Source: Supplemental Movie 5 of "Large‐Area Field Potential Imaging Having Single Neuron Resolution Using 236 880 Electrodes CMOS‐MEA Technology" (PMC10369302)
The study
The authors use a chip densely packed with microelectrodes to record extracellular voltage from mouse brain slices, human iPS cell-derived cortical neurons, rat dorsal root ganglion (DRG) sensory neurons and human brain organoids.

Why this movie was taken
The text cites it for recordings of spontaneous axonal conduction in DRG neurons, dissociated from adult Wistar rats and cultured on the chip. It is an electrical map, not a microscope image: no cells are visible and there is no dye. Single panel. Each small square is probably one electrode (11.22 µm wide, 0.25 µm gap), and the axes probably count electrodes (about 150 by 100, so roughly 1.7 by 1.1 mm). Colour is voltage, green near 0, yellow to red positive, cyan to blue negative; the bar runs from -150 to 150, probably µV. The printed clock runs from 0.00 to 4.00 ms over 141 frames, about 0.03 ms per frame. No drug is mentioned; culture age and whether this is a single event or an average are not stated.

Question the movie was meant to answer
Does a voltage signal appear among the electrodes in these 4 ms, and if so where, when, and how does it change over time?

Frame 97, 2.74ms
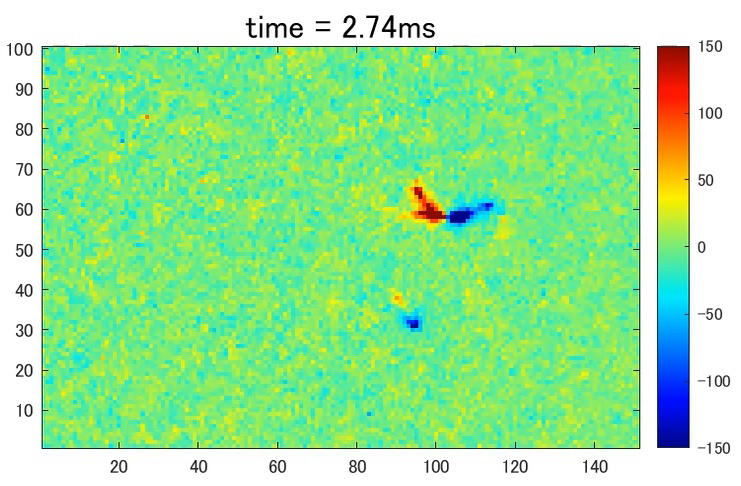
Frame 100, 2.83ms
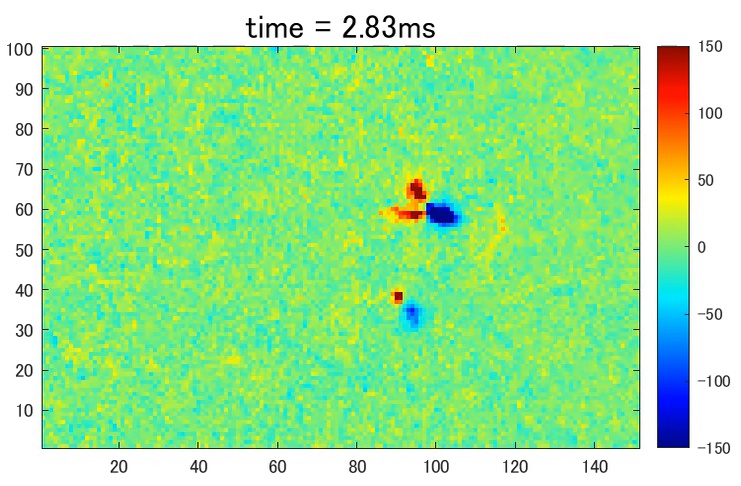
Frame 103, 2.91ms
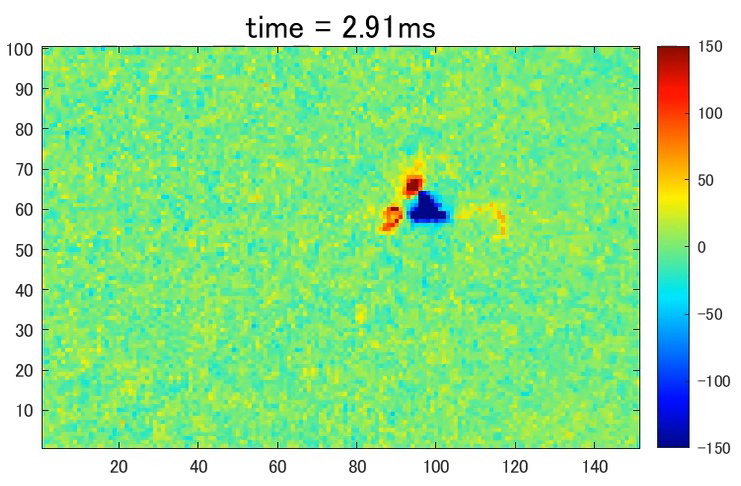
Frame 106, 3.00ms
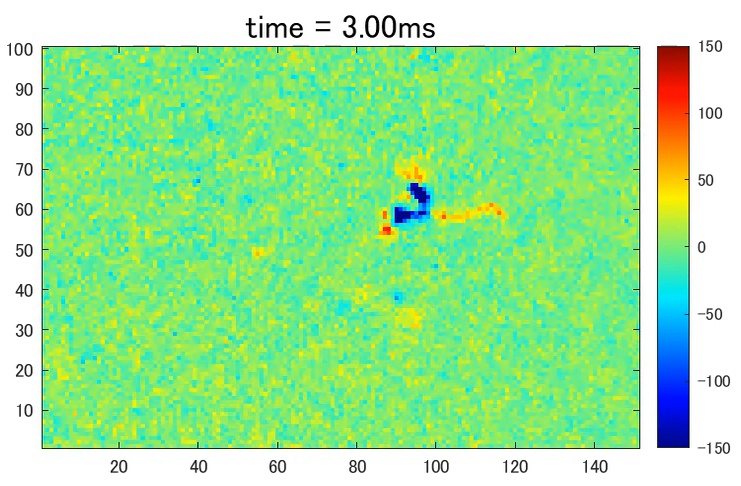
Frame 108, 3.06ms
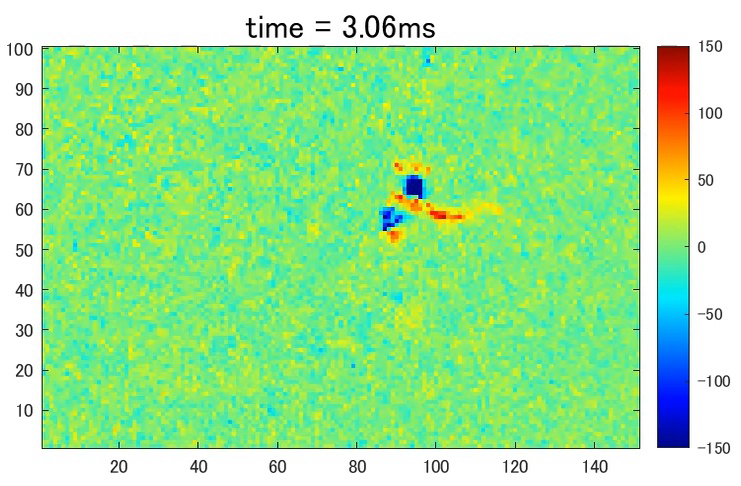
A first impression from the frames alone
The angled limb behaves like a cell body or large swelling entered through a slow, loaded junction, so the neuron's polarity is uncertain. Seen: the spike slows before this fork, then enters the angled limb at only about 0.2-0.4 m/s. The limb's sink condenses into a compact block about 45 by 55 µm that stays beyond -150 through about 3.14 ms. Small positive spots surround its far side, and a compact stationary positive patch replaces it at 3.31-3.43 ms. Only the presumed soma at 0.69 ms shows a similar compact sink followed by a fixed compact positive phase. Established: DRG neurons are pseudo-unipolar in vivo, and a T-junction feeding a large soma is an impedance mismatch that delays spikes. Inference: this could be a stem axon invading a soma, with the first focus instead an ectopic start site or another cell. A growth cone, terminal swelling or tightly adhered arbor would also fit. The notes treat the first focus as the soma throughout.

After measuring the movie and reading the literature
Late compact spike patch looks like slow branch
In one recorded nerve impulse in a cultured sensory neuron, a late compact patch that looked like a possible cell body is better read as the impulse moving slowly along a short side branch, though no image of the cell exists to prove it.

The tests that would settle this, a soma and axon image or repeated and stimulated events, cannot be run. Everything rests on one event and one limb.

The first reader saw a spike slow before a fork, enter an angled limb and condense into a compact block, and suggested a cell body. The slowing is real: from 1.0-1.2 m/s to 0.54 m/s before the fork, then 0.43 m/s along the limb with 0.29 in its middle. The block is real too, 12-19 saturated electrodes with a centroid nearly still for about 0.09 ms.

It does not act as one unit. Sink times climb from 3.00 to 3.28 ms up the limb, and zero crossings, which clipping does not affect, show a gradient of 2.20 ms/mm through the block, like the trunk's 2.00. Across all windows the limb is steeper than about 80% of the rest of the path on either crossing, although one central window is low on the second crossing (0.81). The positive patch that follows is the trailing source climbing into the limb; it moves little after 3.31 ms. Trunk and forks make saturated blobs as large, so compactness is not a soma mark.

Some measurements went against me. The first focus, the presumed soma, is not marked out by the first crossing (36% of path windows are as low), only by the second (7%). I also expected the limb tip to lose its trailing positive, as models of terminating axons predict; it did not differ in that way from the trunk (0.59 against 0.42), so termination is not shown. Slow side branches are common here but not universal: 3 of 4 others run below 0.5 m/s and one at 0.67. Mid-limb sinks and sources are long, so a swelling or attached cell remains possible.

The best reading is a slowly conducting side neurite, about 70%. Seen: ordered conduction through and beyond the block, and a narrowing footprint. Untested: where it ends, whether it branches, and why it is slow.

Doubt about where the spike starts remains. The first focus has 0.37-0.40 ms of leading positive, unlike published somatic spikes, and the paper reports distal initiation in another DRG neuron. That does not make the limb a soma.

Figs 7, 9 and 10, the supplement and the text say nothing about this limb. The nearest paper records sensory axons at 0.35 m/s on such an array. This is ordinary branch conduction, well resolved.

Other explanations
1. Local swelling, growth cone or attached cell within the limb (about 15%). For: slowest mid-limb speed (0.29 m/s), widest sinks, long source phases. Against: nothing direct; compatible with a side branch.
2. Soma of the same neuron entered through a loaded stem (about 8%). For: the slowing, the long phases, the brief pause; block size (12-19 electrodes) is within the paper's soma range. Against: a steep time gradient through the block on both crossings, conduction beyond it, a narrowing footprint, and a first focus that recovers more nearly as one unit (second crossing only).
3. Clipping and smoothing alone (about 5%). Noise autocorrelation of 0.67/0.32/-0.03 at lags 1-3 fits a 3-frame average; that and clipping help the block look static, but do not create the ordered progression.
4. Several fibres overlapping (about 2%). Not excluded; one event only.
Separate and open: the first focus has 0.37-0.40 ms of leading positive with no upstream sink seen in the part of the printed grids I could read. It may be invaded from elsewhere. That does not make the limb a soma.

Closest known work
Nearest: PMC9058065 (passages read): rat sensory axons on an HD-MEA, mean 0.35 ± 0.08 m/s. Same: sensory axons at the limb's speed. Differs: optogenetic stimulation, myelination focus. What is left as new is only this one loaded-looking limb in one event.
- PMC5021702 (passages read): neuritic spikes are triphasic with a prominent first positive; somatic ones have a very small one. The limb fits neuritic; the first focus, usually taken as soma, does not fit somatic. CNS cultures.
- PMC5617635 (passages read): models of bifurcations and terminations reshaping the waveform. Its termination prediction was not met at the limb tip.
- PMC4686302 (passages read): T-junction impedance model, supports the premise only.
- PMC10444024 (passages read): branch tracking on HD-MEA, other neurons.
- PMC10369302 (source, opened).

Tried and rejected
- Termination waveform at the tip: chosen single electrodes suggested a lost trailing positive, but over all unclipped electrodes tips do not differ consistently (limb tip 0.59, first-fork tip 0.68, loop end 0.42, trunk 0.42). Withdrawn.
- First zero crossing as a test separating a compact unit from a path: fails for the first focus; kept only for showing a gradient in the limb.
- All side branches slow: rejected, the loop branch is 0.67 m/s (10 points; the earlier 3-point fit in a check was unusable).
- Saturated area and centroid stillness as soma evidence: rejected (clipping).
- Movie 3 as soma timing control: 0.1 ms steps too coarse.
- Neurite firing before the first focus: too marginal.

